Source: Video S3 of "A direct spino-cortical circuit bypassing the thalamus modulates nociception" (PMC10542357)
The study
The authors trace connections between the spinal cord and sensorimotor cortex in mice, and use calcium imaging and behavioural tests to ask how cortical neurons take part in responses to noxious stimuli.

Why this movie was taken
It belongs to a pair comparing layer 5 neurons (this movie) with layer 4 neurons. The mouse is awake and head-fixed, imaged by two-photon microscopy through a cranial window over hindlimb somatosensory or motor cortex. Neurons express the calcium sensor GCaMP6s (grey, brighter when calcium rises), delivered by virus. In layer 5, expression was restricted to a subset of neurons by a Cre virus injected in the lumbar spinal cord. In these experiments the hindpaw sole was stimulated electrically (noxious: 30 V, 50 Hz, 200 ms); stimulus times in this movie are not stated. Single panel; printed clock runs from 0 to about 66 s. Acquisition was reported as 33.3 ms per frame, though many frames in the file are repeats. No scale bar is given.

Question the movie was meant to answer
Does calcium in these layer 5 neurons change during the recording, in which cells, and when?

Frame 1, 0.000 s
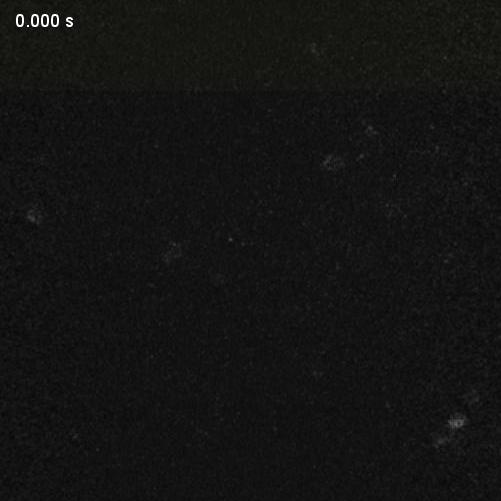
These are layer 5 neurons in the hindlimb sensorimotor cortex of an awake mouse. GCaMP6s expression depends on a Cre virus injected in the lumbar cord, so the labelled cells are probably corticospinal: pyramidal neurons whose axons run to the lumbar segments serving the hindlimb. In other work, the corticospinal tract supports voluntary movement, and its somatosensory part contacts dorsal horn interneurons that combine descending drive with touch input [PMC10157139]. Each spike opens voltage-gated calcium channels, and calcium binding brightens GCaMP6s. Sensors of this family take about a tenth of a second to reach half-height after one spike [PMC10060165] and fade more slowly, so they report bursts and slow changes in firing better than single spikes. The experiment asks whether these output neurons are recruited when the hindpaw is stimulated, and whether they act together.

At the start the population looks mostly quiet. Only a few scattered, faint cell bodies rise above background, as expected for sparse labelling and a sensor that is dim at resting calcium. The lower-right neuron is clearly brighter, with fainter signals beside it. It may have raised calcium from ongoing firing, or simply more sensor; one frame cannot separate these. Other labelled neurons may be present but too dim to see.

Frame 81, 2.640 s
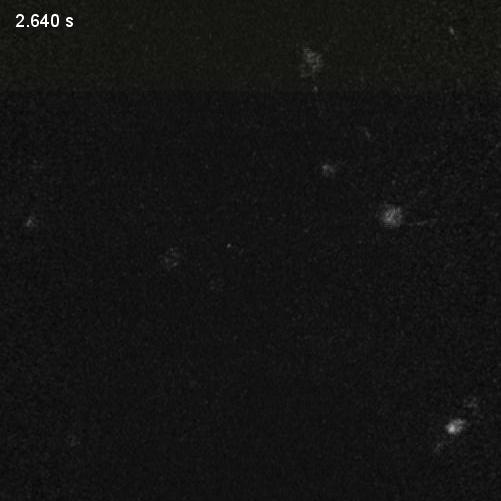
The left-of-centre neuron fires a strong burst as the upper band flashes. The flash lasts from 0.396 to 0.528 s, long enough for a 200 ms stimulus train, and is probably the hindpaw stimulus marker. The soma is already bright within the flash, peaks near 0.9 s and is nearly back to rest by 2.6 s. A small spot above it and faint structures midway toward the lower-right neuron brighten with it, so more than one labelled element may be driven.

Other cells follow in sequence. The right-hand neuron begins to rise by about 0.7 s and stays high, with thin processes, probably its dendrites, lighting up around it by 0.9 s; that suggests continued spiking. The uppermost neuron jumps at about 1.6 s, the upper-right neuron rises modestly, and the lower-right neuron roughly doubles its signal near 2.2 s. This staggering suggests recurrent or behavioural drive after the first response. The tissue shifts sideways slightly during this period, so the animal may be moving, but the far-left neuron does not brighten, so a general focal change is a poor explanation.

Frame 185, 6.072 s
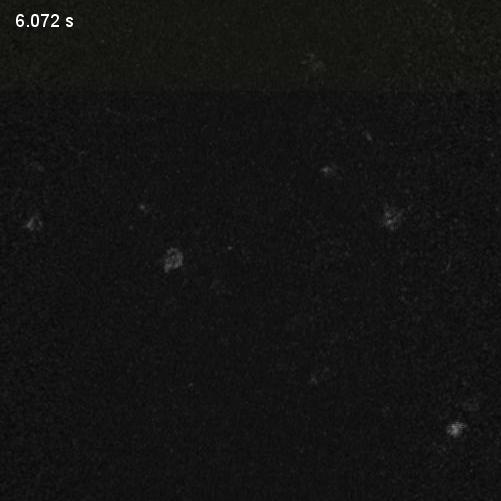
The left-of-centre neuron fires again as a second stimulus marker appears. The upper band flashes at 5.808 and 5.940 s, 5.4 s after the first flash; the soma, near background since about 3.3 s, is just rising in the first of these frames and bright in the second. So its calcium rises within the stimulus itself, as expected for a few spikes driven by ascending sensory input. The small spot above it and a faint soma midway toward the lower-right neuron brighten too, which suggests a dendrite and perhaps a second driven cell.

The right-hand neuron has probably stopped its repeated firing. It stays bright until about 4.4 s, then loses more than half its signal by the flash, and its processes are lost as well. Extrusion pumps and uptake into the endoplasmic reticulum, with slow calcium unbinding from GCaMP6s, would give such a decay. The uppermost neuron declines over the same period. Both declines begin before the marker, so neither is a response to it. The lower-right neuron, strongly raised until about 5.5 s, also dims by 6.1 s.

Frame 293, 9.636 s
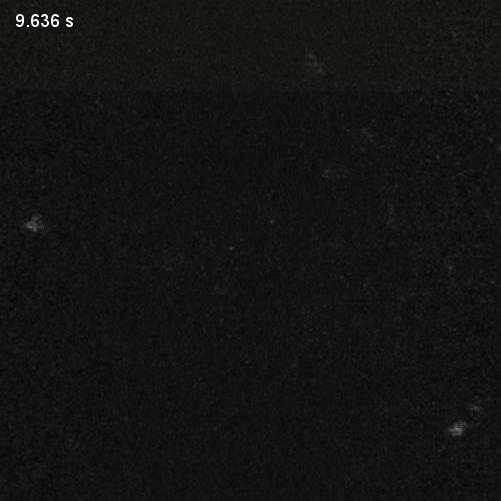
The left-of-centre neuron is probably returning to resting calcium after its short stimulus-linked burst. Its signal halves within about a second of the peak and is near background by about 8 s, with no second rise, a pace that suits calcium clearance plus the slow release of calcium from GCaMP6s. The lower-right neuron stays visible meanwhile, so this is unlikely to be a loss of focus. The right-hand neuron also finishes its decline, from faint at 6.1 s to almost invisible by about 8.4 s.

The neuron at the far left does the opposite: it brightens from about 7 to 8.4 s, nearly doubling its signal, and holds most of that, probably through continued firing that adds calcium faster than it is cleared. It starts more than a second after the marker, so its activity looks spontaneous or behavioural. Activity thus passes between individual cells with no joint volley, and no further marker is seen.

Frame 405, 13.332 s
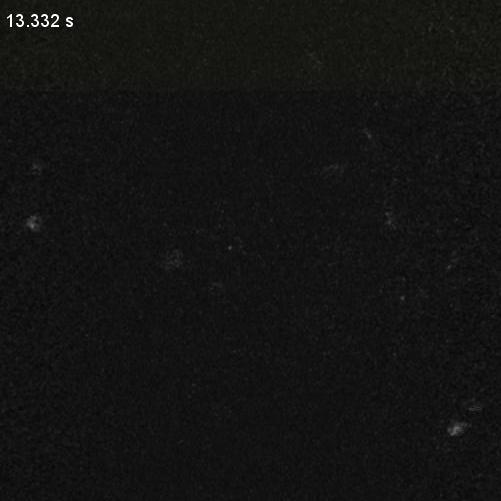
The left-of-centre neuron fires a third burst exactly at a marker. The upper band flashes at 11.220 s, when the soma is already emerging; it is bright by 11.35 s, then fades through 13.3 s. This fast rise and slower decay suits rapid calcium entry during spikes, followed by clearance and slow release from GCaMP6s. The marker makes a hindpaw-driven response the likeliest reading.

Two other cells join about two thirds of a second after the flash. The neuron above the far-left cell jumps at about 11.9 s and weakens by 13 s. Below the right-hand cell, a compact spot with a thin process appears at 11.9 s and fades over about a second; this is probably a separate neuron with its dendrite. The later start suggests recurrent input, or input from a movement evoked by the stimulus. The right-hand neuron reappears only faintly.

The far-left neuron loses about a fifth of its signal after the flash, and the uppermost neuron dims too, while the lower-right neuron shows no clear fall. A brief pause in firing could do this, though one event cannot show it.

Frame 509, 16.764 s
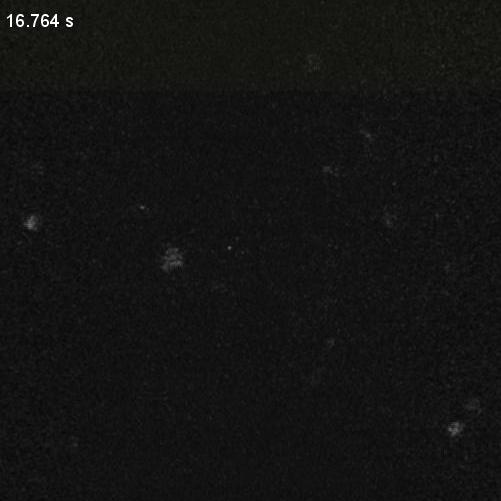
The left-of-centre neuron finishes clearing calcium and then fires with the next marker. It sinks almost to background by about 14 s and stays there until the upper band flashes at 16.500 and 16.632 s; the soma is barely up in the first of these frames, clear in the second and bright at 16.8 s. A rise within a quarter of a second suits a short spike burst driven by the stimulus.

The flashes now fall near 0.4, 5.8, 11.2 and 16.5 s, about 5.4 s apart, and this neuron has risen with each of them, with no rise in between. That pattern is hard to explain by chance firing and points to a reliable hindpaw-linked input, although the marker's meaning is inferred.

A small spot above the soma, perhaps its dendrite, and the faint soma midway toward the lower-right neuron brighten as well. The neuron below the right-hand cell does not respond yet. The far-left neuron had been climbing slowly since its last dip, to about 15–16 s, probably with ongoing firing.

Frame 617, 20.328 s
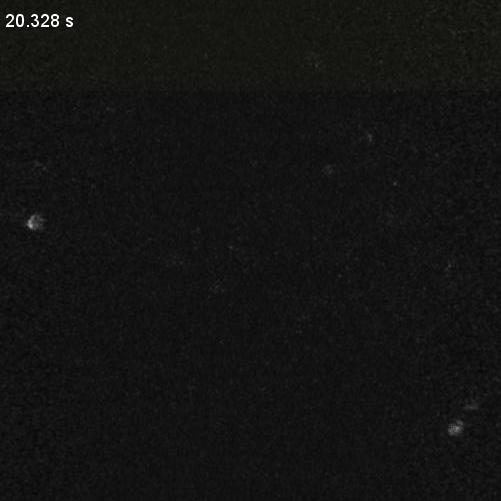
The left-of-centre neuron probably stops firing after its stimulus-linked burst and returns to resting calcium. It loses much of its signal by 17.4 s, fades more slowly through 18.5 s, and is close to background from about 19.1 s onward, with no second rise. This fast-then-slow fall suits calcium extrusion and buffering, stretched by slow release from GCaMP6s. Each event therefore looks like a brief burst rather than sustained firing.

The far-left neuron dips by about a fifth after the 16.5 s marker, lowest near 17 s, then nearly doubles by 19.5 s. A dip also followed the 11.2 s marker, so the stimulus may briefly interrupt its firing before activity builds again. The lower-right neuron rises for about half a second near 17.3 s, then returns to its earlier level and stays visible, so bleaching or a general loss of focus is unlikely to explain the far-left dip or the left-of-centre fade.

No marker is seen in this interval and the left-of-centre neuron is silent, as expected if the stimulus is what drives it.

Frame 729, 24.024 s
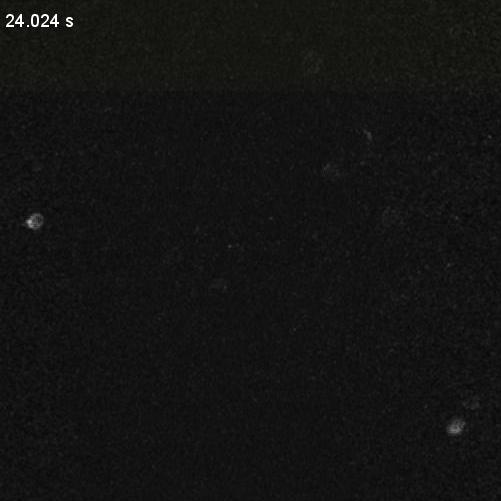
The left-of-centre neuron fires another short burst with a marker at 21.912 s. Its soma is already emerging in the flash frame, clearly bright at 22.2 s, dimmer by 22.7 s and almost gone by 24.0 s, as calcium enters briefly and is then cleared. A small spot above it, possibly a dendrite, and a faint soma with a short process midway toward the lower-right neuron also rise within a quarter of a second. Their repeated appearance with the flash makes a second stimulus-driven cell plausible.

The neuron below the right-hand cell lights up at about 22.2 s, as a compact spot with a thin process, and fades over about a second. It also responded late after the 11.2 s marker but not after 16.5 s, so its recruitment is less reliable.

The far-left neuron does not hold its signal: it falls by about a third from the flash to 22.8 s and recovers by 24 s. The lower-right neuron barely changes, so a general focal change is unlikely. A third such dip suggests that the stimulus suppresses this cell's ongoing firing, perhaps through local inhibitory neurons.

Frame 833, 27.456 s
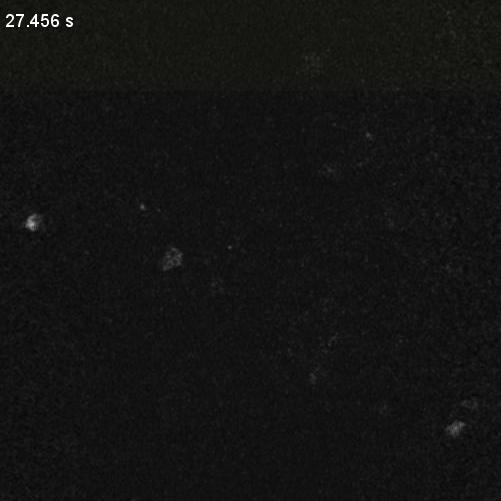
The left-of-centre neuron fires on schedule with a marker at 27.324 s. It stays near background from 24.0 to 27.1 s, its soma appears in the flash frame itself and is plainly visible at 27.5 s. A rise this tightly tied to the flash, after three quiet seconds, again points to stimulus-driven spikes.

A small spot above this soma reappears with it, which fits a co-active dendrite, and the faint soma and process midway toward the lower-right neuron light up within the same quarter of a second, as after earlier markers.

The far-left neuron shows the opposite pattern. It climbs by about a third between 24 and 26 s, probably with sustained firing, and begins to fall as soon as the flash appears, losing about a fifth by 27.5 s. So the stimulus seems to excite one small group of these output neurons and to reduce activity in another.

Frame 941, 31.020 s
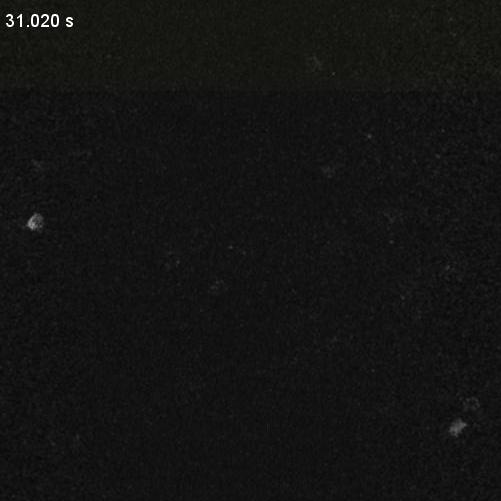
The left-of-centre neuron clears its calcium after the stimulus: it is dimmer at 28.0 s, faint by 28.6 s and near background from about 29.4 s. The small spot above it fades sooner, as expected for a thin dendrite that extrudes calcium faster than a soma.

Other cells come in later. Below the right-hand neuron, a compact spot within a faint halo lights up at 28.0 s, about two thirds of a second after the flash, with thin diverging processes that are probably dendrites. The processes go by about 28.9 s and the spot fades until about 30.2 s. This stronger repeat of its earlier late events suggests recurrent or movement-related input. A small soma just below and to the right of the left-of-centre cell, steady until now, roughly doubles its signal at 28.1 s and fades by about 30 s; it did not do this after earlier flashes.

The far-left neuron drops to about half its pre-stimulus signal by 28.3 s and recovers much of it by 30.2 s, while the lower-right neuron keeps its signal. A transient pause in firing fits better than a focal change.

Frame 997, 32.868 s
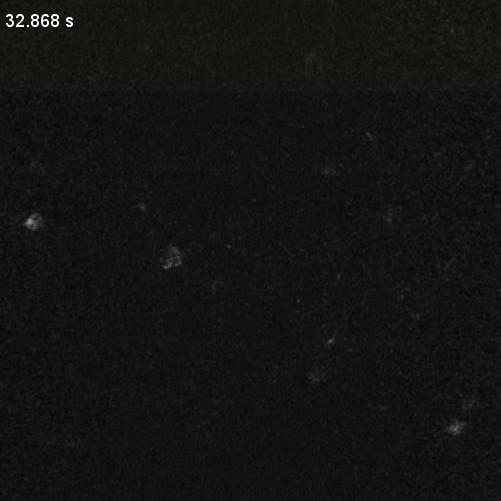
The left-of-centre neuron responds to another probable hindpaw stimulus. The upper band flashes at 32.604 and 32.736 s; the soma is just emerging in the first frame, clear in the second and bright at 32.868 s. Sensory volleys reach cortex within tens of milliseconds in other work, so most of this rise likely reflects calcium entry during a few spikes and the slower response of GCaMP6s.

This is the seventh flash since the start, all about 5.4 s apart, and this neuron has risen with every one. The marker's meaning is still inferred, and a stimulus-evoked movement could add input.

The small spot above the soma returns with it, again suggesting a dendrite. The faint soma midway toward the lower-right neuron also brightens on the same frames, while the process just above it had already flickered from about 30.6 s, so that process has activity of its own. The far-left neuron, which had settled somewhat lower by 31.8 s, has hardly changed by 32.868 s; the lower-right one dims slightly.

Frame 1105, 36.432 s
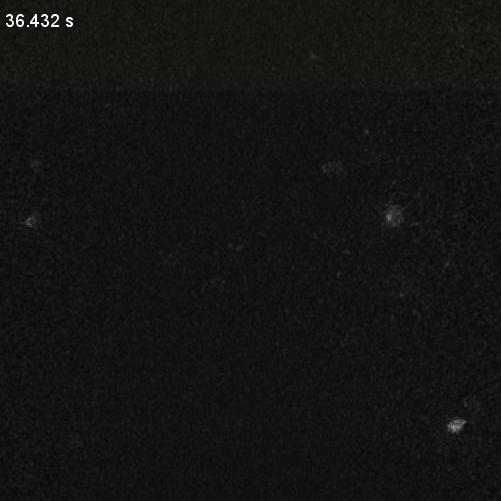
The left-of-centre neuron ends its probable response to the hindpaw, falling sharply by 33.5 s and reaching background by about 34.6 s as its calcium clears.

The neuron below the right-hand cell follows about half a second after the flash: its spot and thin process appear by 33.1 s, the process is gone by 34.1 s and the spot fades more slowly. Similar late events followed the 11.2, 21.9 and 27.3 s flashes, so delayed stimulus-linked drive, or movement that repeats with each stimulus, is plausible.

The far-left neuron falls by about a quarter by 33.4 s, as after earlier flashes, but this time it does not recover; it sinks to about a third of its signal by 36 s, so its ongoing firing has probably stopped.

A new phase begins around 35 s. The right-hand neuron brightens from about 35.2 through 36.4 s, and the lower-right neuron about doubles by 36.4 s, both more than two seconds after the marker. The tissue also shifts sideways by more than before. That combination suggests that the animal moved or became more aroused, which would recruit these cells independently of the stimulus; motion may exaggerate the changes.

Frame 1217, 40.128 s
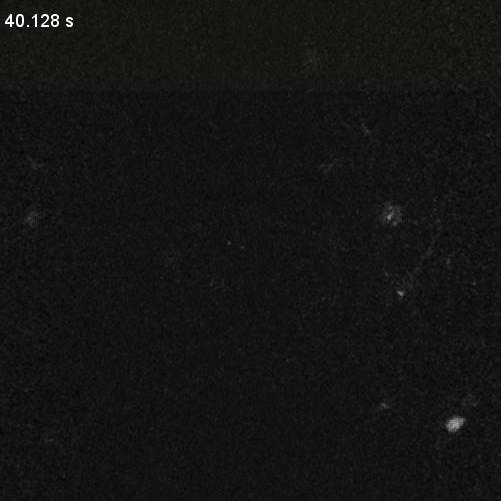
The left-of-centre neuron responds to another probable hindpaw stimulus. The upper band flashes at 38.016 s, when its soma is already visible; it is brightest near 38.3 s, dim by 38.9 s and almost gone by 39.5 s. The brief rise again suggests a few spikes followed by calcium clearance.

The right-hand neuron keeps its raised signal through this event and peaks near 39.7 s, so its firing continues independently of the stimulus. The neuron above the far-left cell brightens at about 37.6 s, just before the flash, and stays up for about a second; it too looks spontaneous or behavioural.

The neuron below the right-hand cell shows a weak spot at 38.3 s, about a quarter of a second after the flash, fades by 39.5 s, then lights up again at 40.1 s with a long thin process, two seconds after the stimulus. So it is not driven by the stimulus alone. The far-left neuron stays dim throughout and shows no dip, as expected if it is not firing. Continued sideways tissue shifts fit a moving animal, which may supply this extra drive.

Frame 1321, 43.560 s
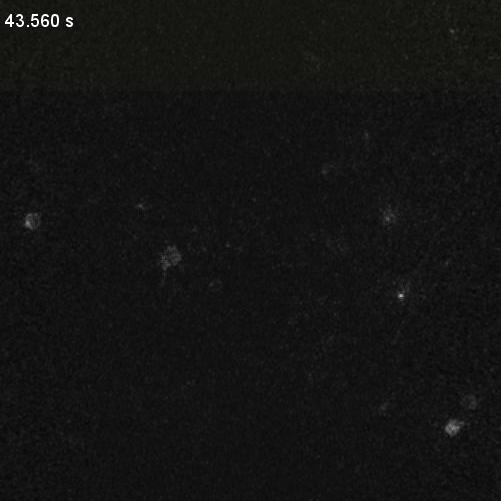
The left-of-centre neuron responds again as the upper band flashes at 43.296 and 43.428 s. It stays near background through 43.2 s, rises on the second flash frame and is clear at 43.56 s. Repeated responses at this interval, with little visible firing between them, suggest that this cell is reliably driven. A small spot above it rises with it.

The neuron below the right-hand cell is now active on its own schedule. Its spot and long process brighten near 40.4 s, again near 41.6 s, and a third time at about 43.2 s, just before the flash, so this last event cannot be a response to that stimulus. Bursting this frequent suggests that its recurrent or behavioural input has increased.

The right-hand neuron dims from 40.1 to about 41.8 s, then partly recovers, and the far-left neuron about doubles between 40.1 and 41.7 s, probably by firing again. The lower-right neuron dims at 41.8–42.5 s while the soma just above it emerges, and this reverses by 43.0 s; a small focal shift is more likely there than opposite firing.

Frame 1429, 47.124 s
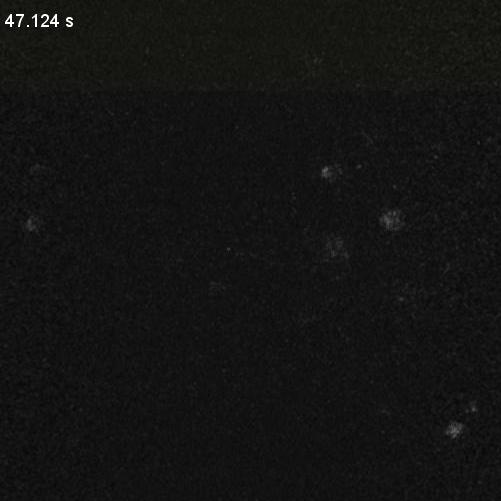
The left-of-centre neuron ends its stimulus response, dimming by 44.1 s and reaching background by about 44.7 s, while other layer 5 cells become more active between stimuli. The right-hand neuron brightens by 44.1 s and stays raised through 47.1 s, so its taper has reversed, probably through renewed firing; this signal far outlasts the brief driven response. The far-left neuron instead falls to about half after the 43.3 s flash and stays dim.

The neuron above the far-left cell rises sharply at about 44.7 s, peaks near 45.7 s, then drops back by 47.1 s. A diffuse soma below and left of the right-hand neuron emerges gradually from about 45 s. The upper-right neuron, above and left of the right-hand cell, jumps at 46.6 s with thin processes, probably dendrites, and fades within about half a second. This staggering suggests recurrent or behavioural drive, since no marker falls in this interval.

The tissue shifts most around 45–46 s, when the lower-right neuron weakens, so motion probably exaggerates some changes. It is a poor explanation for bursts that rise in a single cell and its own processes.

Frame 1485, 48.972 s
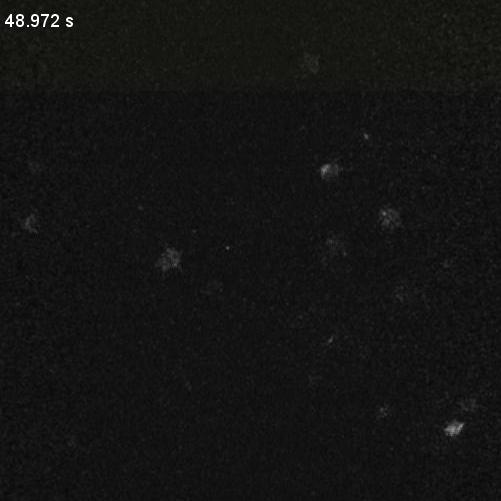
The left-of-centre neuron responds once more to the probable hindpaw stimulus. The upper band flashes at 48.708 and 48.840 s; the soma is absent at 48.4 s, faint in the first flash frame and clearly bright at 48.972 s, so its calcium rises as the stimulus arrives. Its faint start during the flash would fit spikes already driven by a train lasting 200 ms.

The upper-right neuron, above and left of the right-hand cell, instead fires its strongest burst about a second before the marker. Its soma jumps at 47.5–47.7 s, with thin, beaded processes lighting up on both sides, probably its dendrites. The processes are mostly lost by 48.3 s while the soma fades more slowly, as expected if thin processes clear calcium faster. The uppermost neuron rises in the same frames and fades by 48.7 s, so the two cells probably share an input. The right-hand neuron holds steady, arguing against a focal shift. This joint burst therefore looks spontaneous or behavioural, and neither cell shows a clear second rise with the stimulus.

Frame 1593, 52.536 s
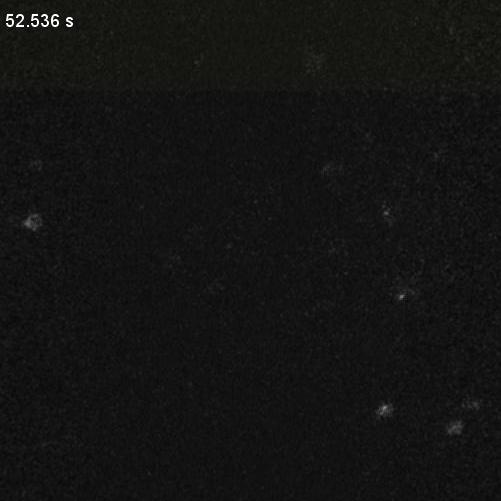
The left-of-centre neuron completes another brief stimulus response. It is dimmer at 49.6–50.0 s and near background by about 50.8 s, as calcium is cleared once its few spikes end. The upper-right neuron keeps a remnant of its burst until about 50.7 s and then loses most of it.

The neuron below the right-hand cell brightens at 49.1–49.2 s, about half a second after the flash, and fades by 50 s, which matches its earlier delayed responses. It then brightens more strongly at 51.7–52.0 s, three seconds after the flash, as a compact spot within a hazy halo. So this cell probably has both stimulus-linked and spontaneous activity.

The right-hand soma fades, but a compact spot at its edge flashes at 50.0 and 51.2 s, perhaps a dendrite. The lower-right neuron loses more than half its signal from about 50 s, while the soma to its left triples and the far-left neuron doubles by 52.5 s. The small soma beside the left-of-centre cell and other resting structures stay constant, so a general focal drift is unlikely to explain all of this; firing has probably shifted from some cells to others.

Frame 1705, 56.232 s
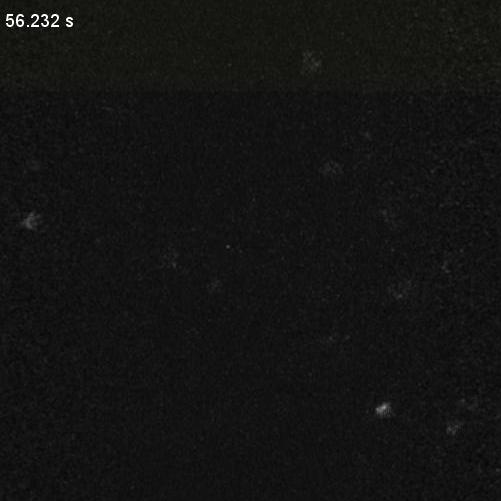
The left-of-centre neuron responds to the next probable hindpaw stimulus. It rests near background through 53.9 s, its soma appears in the flash frame at 54.120 s, is clear by 54.4 s and is faint by 56.2 s as calcium is cleared. A response this late in the recording shows that its drive has not been lost, although the peak is weaker than at the first stimulus, which suggests partial adaptation.

The neuron below the right-hand cell starts to rise at 54.4 s and is bright by 54.5–54.8 s, about half a second after the flash, then fades. This matches its earlier delayed events, so late stimulus-linked input or evoked movement remains likely for part of its activity. The compact spot at the edge of the right-hand soma jumps at 54.8 s too, as it also did between stimuli, near 52.8 s.

The far-left neuron drops by about a fifth or more after the flash and does not recover by 56.2 s, again as if the stimulus reduced its firing. The soma to the left of the lower-right neuron keeps brightening, while the lower-right neuron continues its slow decline.

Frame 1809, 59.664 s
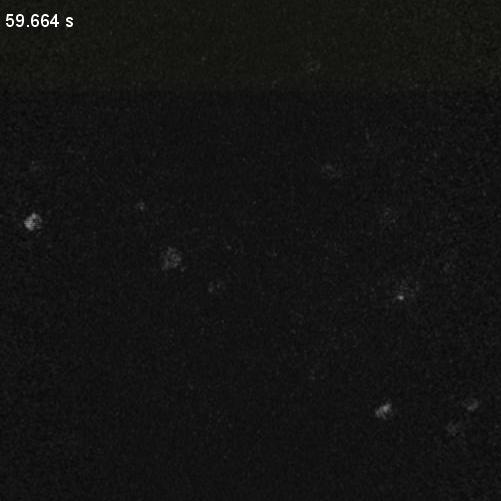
The left-of-centre neuron responds again as the upper band flashes at 59.400 and 59.532 s. Its soma is near background through 59.3 s, barely up in the first flash frame and clearly bright at 59.7 s. The small spot above and left of it returns too, which fits a co-active dendrite.

The neuron below the right-hand cell has two calcium events outside this rhythm. Its spot rises at 56.9 s, peaks near 57.2 s with a thin process and fades by 58.5 s. At 59.0–59.1 s both return strongly, with a beaded process like a dendrite, about a third of a second before the flash, so spontaneous or recurrent drive fits better than a response to this stimulus. The process vanishes within about half a second, as a thin dendrite clearing calcium quickly could do.

The compact spot at the edge of the right-hand soma also brightens at 56.8–57.6 s, so the two structures may share input, but it is silent at 59.1 s. The far-left neuron about doubles between 57 and 59.1 s, probably with sustained firing, and begins to dim by 59.7 s.

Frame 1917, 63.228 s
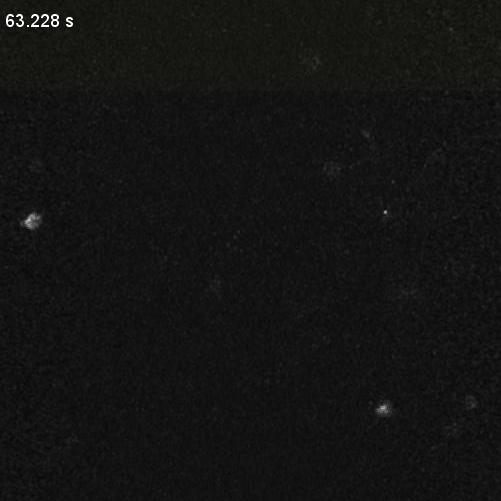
The left-of-centre neuron completes another brief stimulus response: its soma is dimmer by 60.2 s, faint at 60.9 s and near background from about 61.1 s, with no second rise. This repeats the earlier pattern of a few spikes followed by calcium clearance. The far-left neuron falls by about a third between 59.7 and 60.0 s, stays low until about 61.5 s and then nearly doubles by 62.3 s. The same fall followed earlier flashes whenever this cell was bright, which strengthens the idea that the stimulus suppresses its firing. The soma to the left of the lower-right neuron keeps its signal, so focus loss is unlikely.

The right-hand cell, or a process crossing it, may have a dendritic calcium event after the stimulus. A compact spot there jumps at 59.9 s, about half a second after the flash, brightens again near 61.0 s, when a long, thin process running obliquely from it shows, and fades by 62 s. The spot could be a dendrite crossing the imaging plane, perhaps an apical trunk. Its return near 63.0 s, with no marker, argues against stimulus drive alone.

